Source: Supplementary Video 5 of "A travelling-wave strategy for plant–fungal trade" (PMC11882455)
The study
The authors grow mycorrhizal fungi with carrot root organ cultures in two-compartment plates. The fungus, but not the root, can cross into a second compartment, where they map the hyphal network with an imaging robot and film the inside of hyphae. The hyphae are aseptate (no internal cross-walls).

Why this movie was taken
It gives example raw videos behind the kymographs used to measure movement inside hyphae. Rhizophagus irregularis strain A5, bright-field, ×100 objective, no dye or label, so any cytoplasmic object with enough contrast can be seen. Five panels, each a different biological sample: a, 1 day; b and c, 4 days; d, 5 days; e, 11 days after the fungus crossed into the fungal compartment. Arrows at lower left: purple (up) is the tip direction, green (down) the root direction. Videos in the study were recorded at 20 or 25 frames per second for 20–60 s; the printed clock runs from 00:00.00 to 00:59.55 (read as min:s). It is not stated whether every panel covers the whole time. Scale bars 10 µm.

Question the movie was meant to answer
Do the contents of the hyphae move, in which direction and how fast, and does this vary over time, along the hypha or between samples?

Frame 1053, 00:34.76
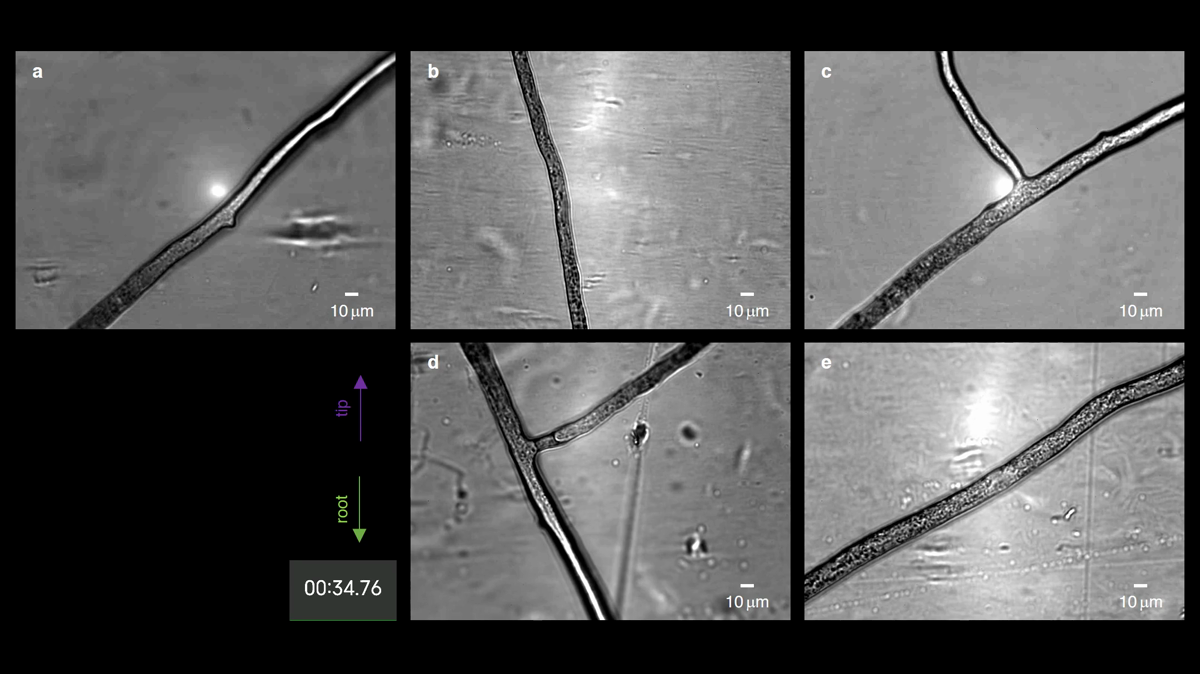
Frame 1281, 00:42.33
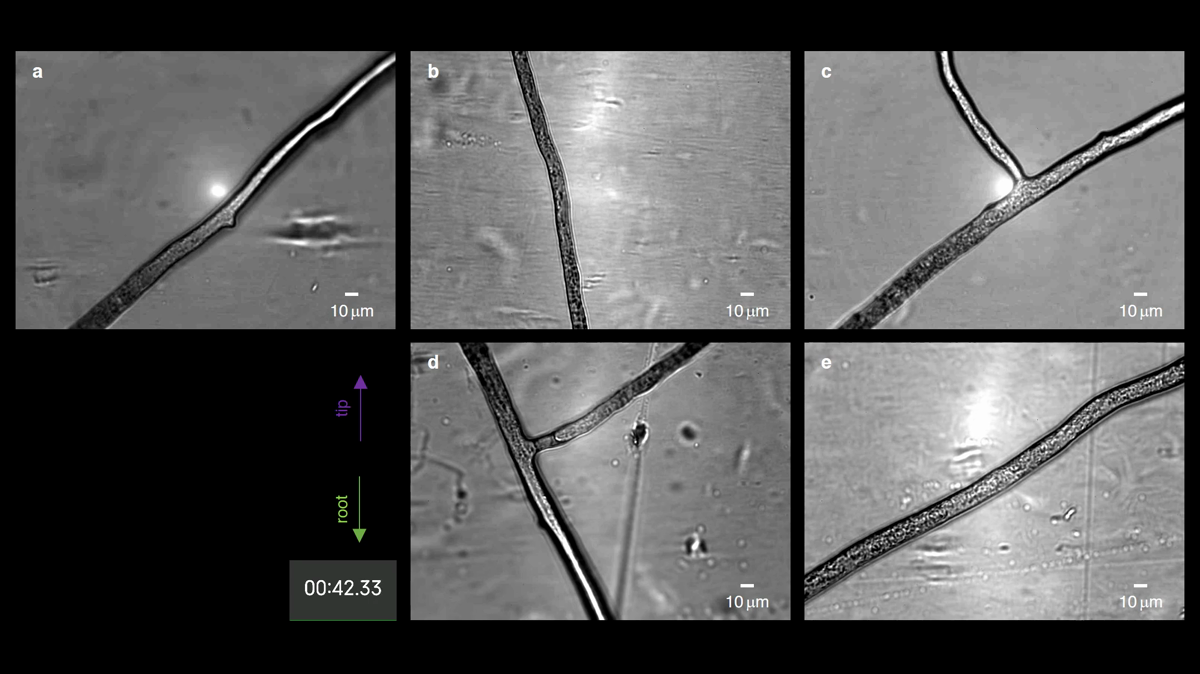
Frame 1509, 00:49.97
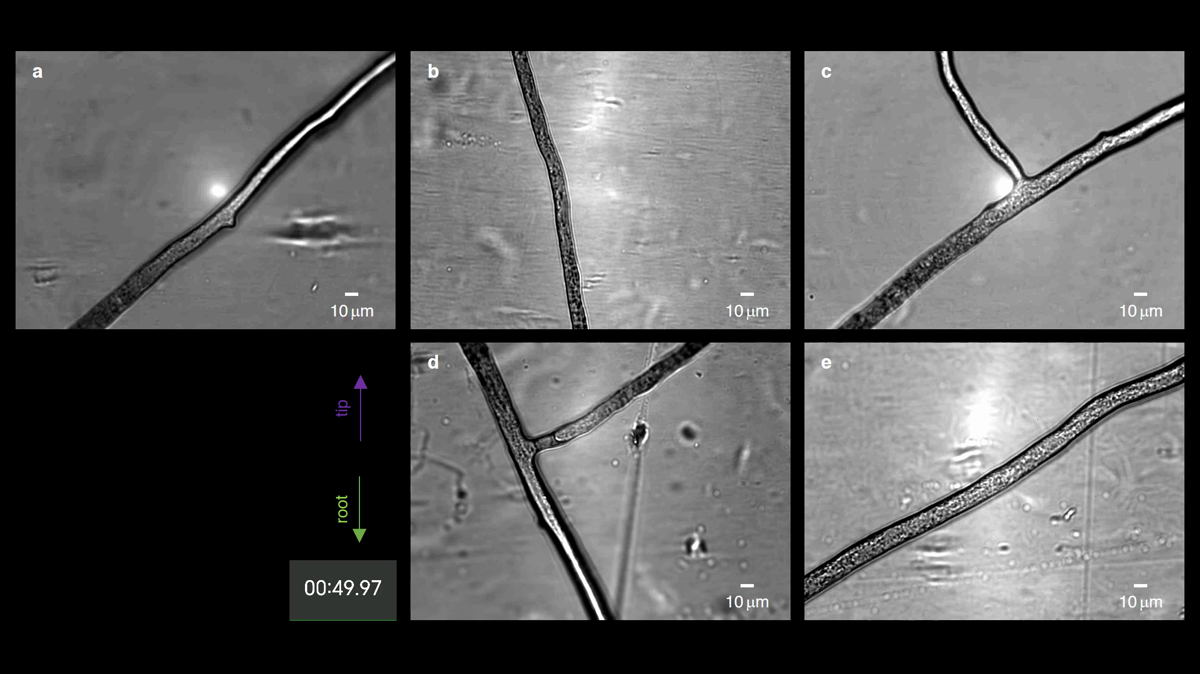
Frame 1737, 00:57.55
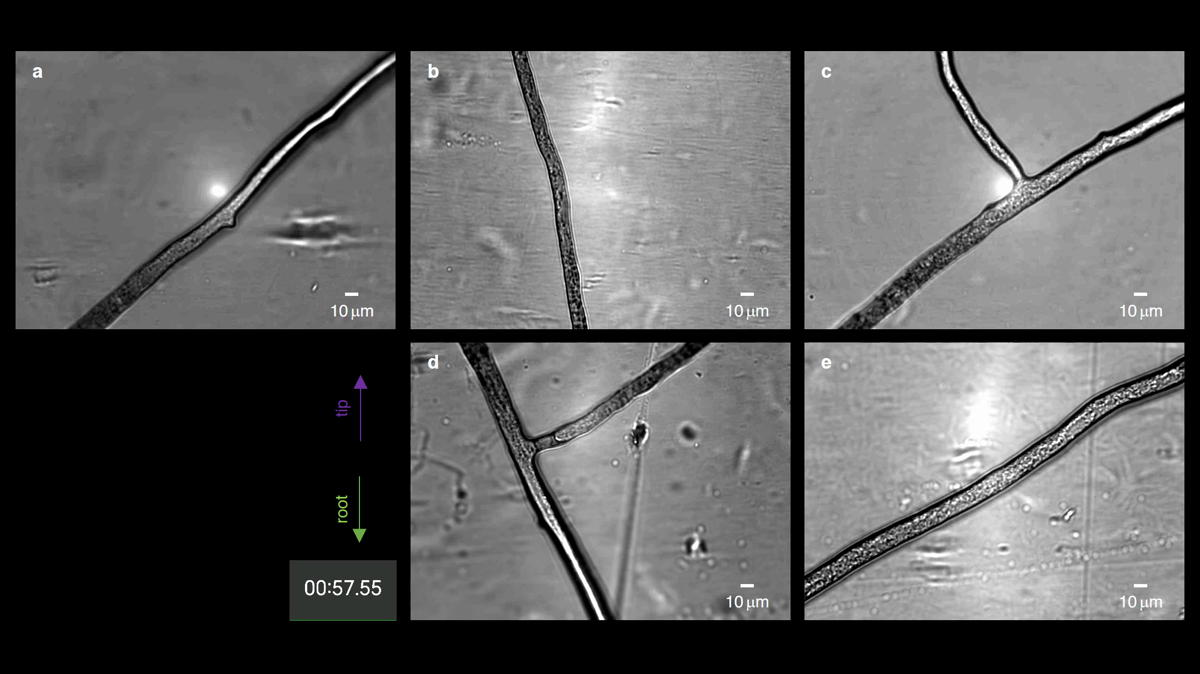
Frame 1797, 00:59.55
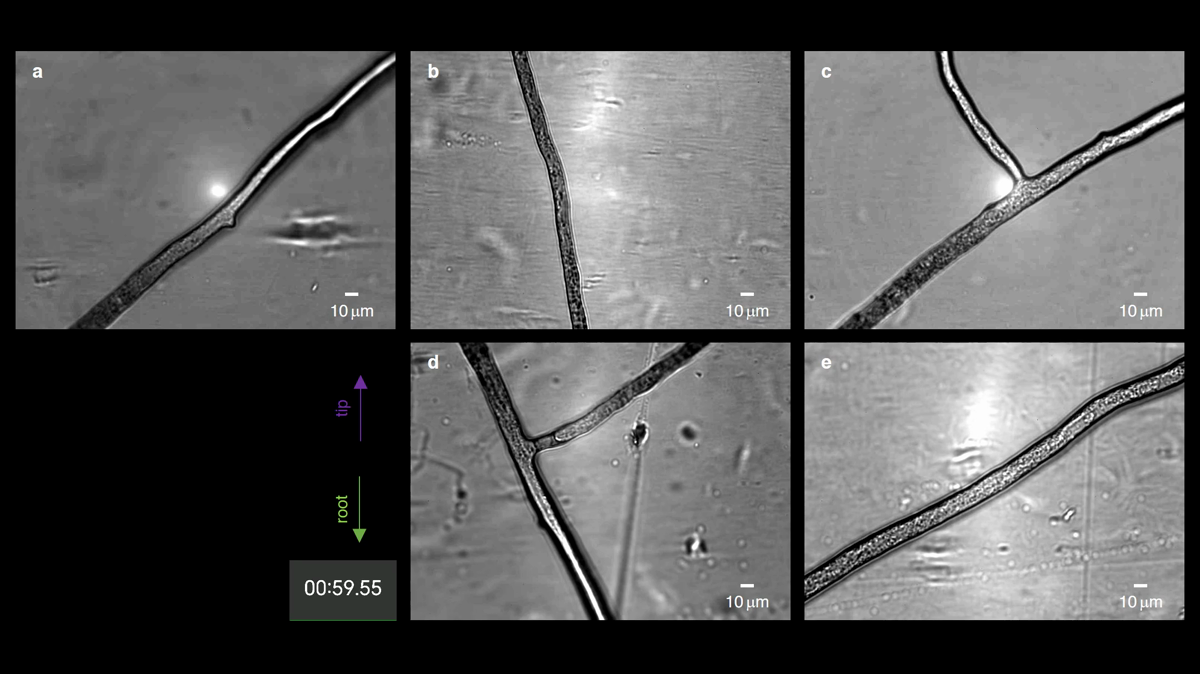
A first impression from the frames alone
Neighbouring stretches of one tube carry different transport modes without a visible branch between them. Seen: after about 42.6 s granules in the tip-side half run mainly tipward, up to 6-8 µm/s, while in the root-side half granules cross in both directions, about 5 tipward and 4 rootward, with low mean speed. Established: in a rigid sealed tube net volume flow must match along the length. Inference: there must be an unseen compensating layer, for example rootward return flow above or below the focal plane, a long vacuole taking part of the cross-section, or fluid and granules moving at different rates. Earlier, e moved as one column along its whole visible length, so this is a change of state within one tube.

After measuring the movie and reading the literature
Opposing granule streams share one fungal tube unevenly
In one filmed fungal tube, a column of granules reverses as a unit along the whole visible length while a second, opposite stream is clear in one half and, in the other, narrows to the tube's edge and fades, possibly because the two halves were in focus at different depths.

This fungus has hyphae without cross-walls, so bulk contents should move alike in neighbouring unbranched stretches. The first reader saw panel e break that expectation after 42.6 s. The tests that would settle it, a z-stack and a full-depth flux measurement, are impossible here, and everything below concerns one hypha in one clip.

What is seen. The contrast is real: at 44-56 s the tipward share of moving contrast rises from 0.42 at the root end to 0.95 at the tip end, while the same measure gives 0.02-0.08 in 8 of 8 segments when the column runs rootward. But it is not two modes meeting in one tube. The tipward column shares one speed history along the tube, r = 0.98 between ends in the same lane. A rootward stream is superimposed. At the midline it gives 4 and 5 tracks in the two uppermost of five lanes (shuffled expectation 0.8 and 0.5) and none in the other three. At arc 310 only the edge lane carries it (3 tracks against 0.8), and at arc 370 no lane does. So part of the 'unseen' counterflow is visible in the tip half, and it fades further on.

Whether this is a change of state is unresolved. After 43 s a root-end counter-peak appears in 9 of 9 windows, but in only 2 of 6 earlier tipward windows, although rootward energy exceeded the null in some root-end lanes at 13-24 s.

What is inferred. The lower wall darkens about 20 s earlier on the tip side and the background blurs through the clip, so the halves were probably imaged at different depths. The missing counterflow may lie out of focus. Against this, nothing rootward is detected at arc 370, and real thinning of the stream cannot be excluded. Focus drift cannot produce the abrupt reversal near 43 s. What drives either stream is untested.

Elsewhere, direction balance varies along a limb in Videos 6 and 9 but not 3, and in 4 of 28 tests in panels a, c and d. The exact lane pattern was not shown elsewhere.

The source paper reports antiparallel streams and lag-free bulk motion but analyses one central 20 µm line per video, so this arrangement is not described in what I read. Cautions: the scale bar disagrees about twofold with the stated field, and tip/root directions in panels b, d and e appear opposite to Extended Data Fig. 10. The remaining lead, modest, is a counter-lane whose speed did not follow the column after 43 s (r = -0.02, nine windows).

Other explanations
(1) Real axial change, granules joining or leaving the stream or a vacuole filling part of the tip-side section (about 30%). For: 0 of 5 lanes carry rootward tracks at arc 370. Against: the column keeps the same speed history on both sides. Focus not removed.

(2) Focus artefact as the whole explanation (about 10%). For: the wall-timing step at arc 270-310 is close to where the lane fades. Against: the lane boundary is oblique between lanes. Smooth focus drift also cannot give the abrupt 43 s reversal.

(3) Aliasing from one kept frame in four: rejected; long continuous opposite tracks, control 0.02-0.08.

(4) Hidden branch or crossing hypha: none visible; not excludable below focus.

(5) Fluid and granules moving at different rates: untestable without a label.

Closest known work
NEAREST: PMC11882455 (source, opened). Same: antiparallel streams and lag-free bulk motion. Left as new: in one hypha, the opposite stream's share and lateral position change along a short unbranched stretch while the column is uniform.

PMC6775453 (opened, selected passages): Phytophthora palmivora nuclei moving against surrounding mass nuclear flow; individual nuclei in an oomycete, not a sustained lane.

PMC8027207 (opened, selected passages): Rhizophagus hyphae with quantum-dot apatite; flows and about 5 µm vacuoles when apatite was supplied; no axial comparison in what I read.

PMC2694278 (opened, selected passages): fast streaming through Neurospora septal pores; no opposed lanes in what I read.

Nine keyword searches gave nothing closer; open-access titles and abstracts only, so older work may be missed.

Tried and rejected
Mean-lane kymograph hid the lanes, so lane-resolved analysis followed. The 8-s track list is replaced by separated crossing counts with a shuffled null, because neighbouring scores were not independent. Tracing of b-d failed and crashed; b, Video 3, 6 and 9 come from a check, a, c and d from a check (a check's panel a was mis-traced and is dropped). The claim that the counter-stream was already present before 43 s was narrowed to 'mixed', and constant speed throughout was dropped. Net volume balance not attempted. ED Fig. 10e match made by eye only.

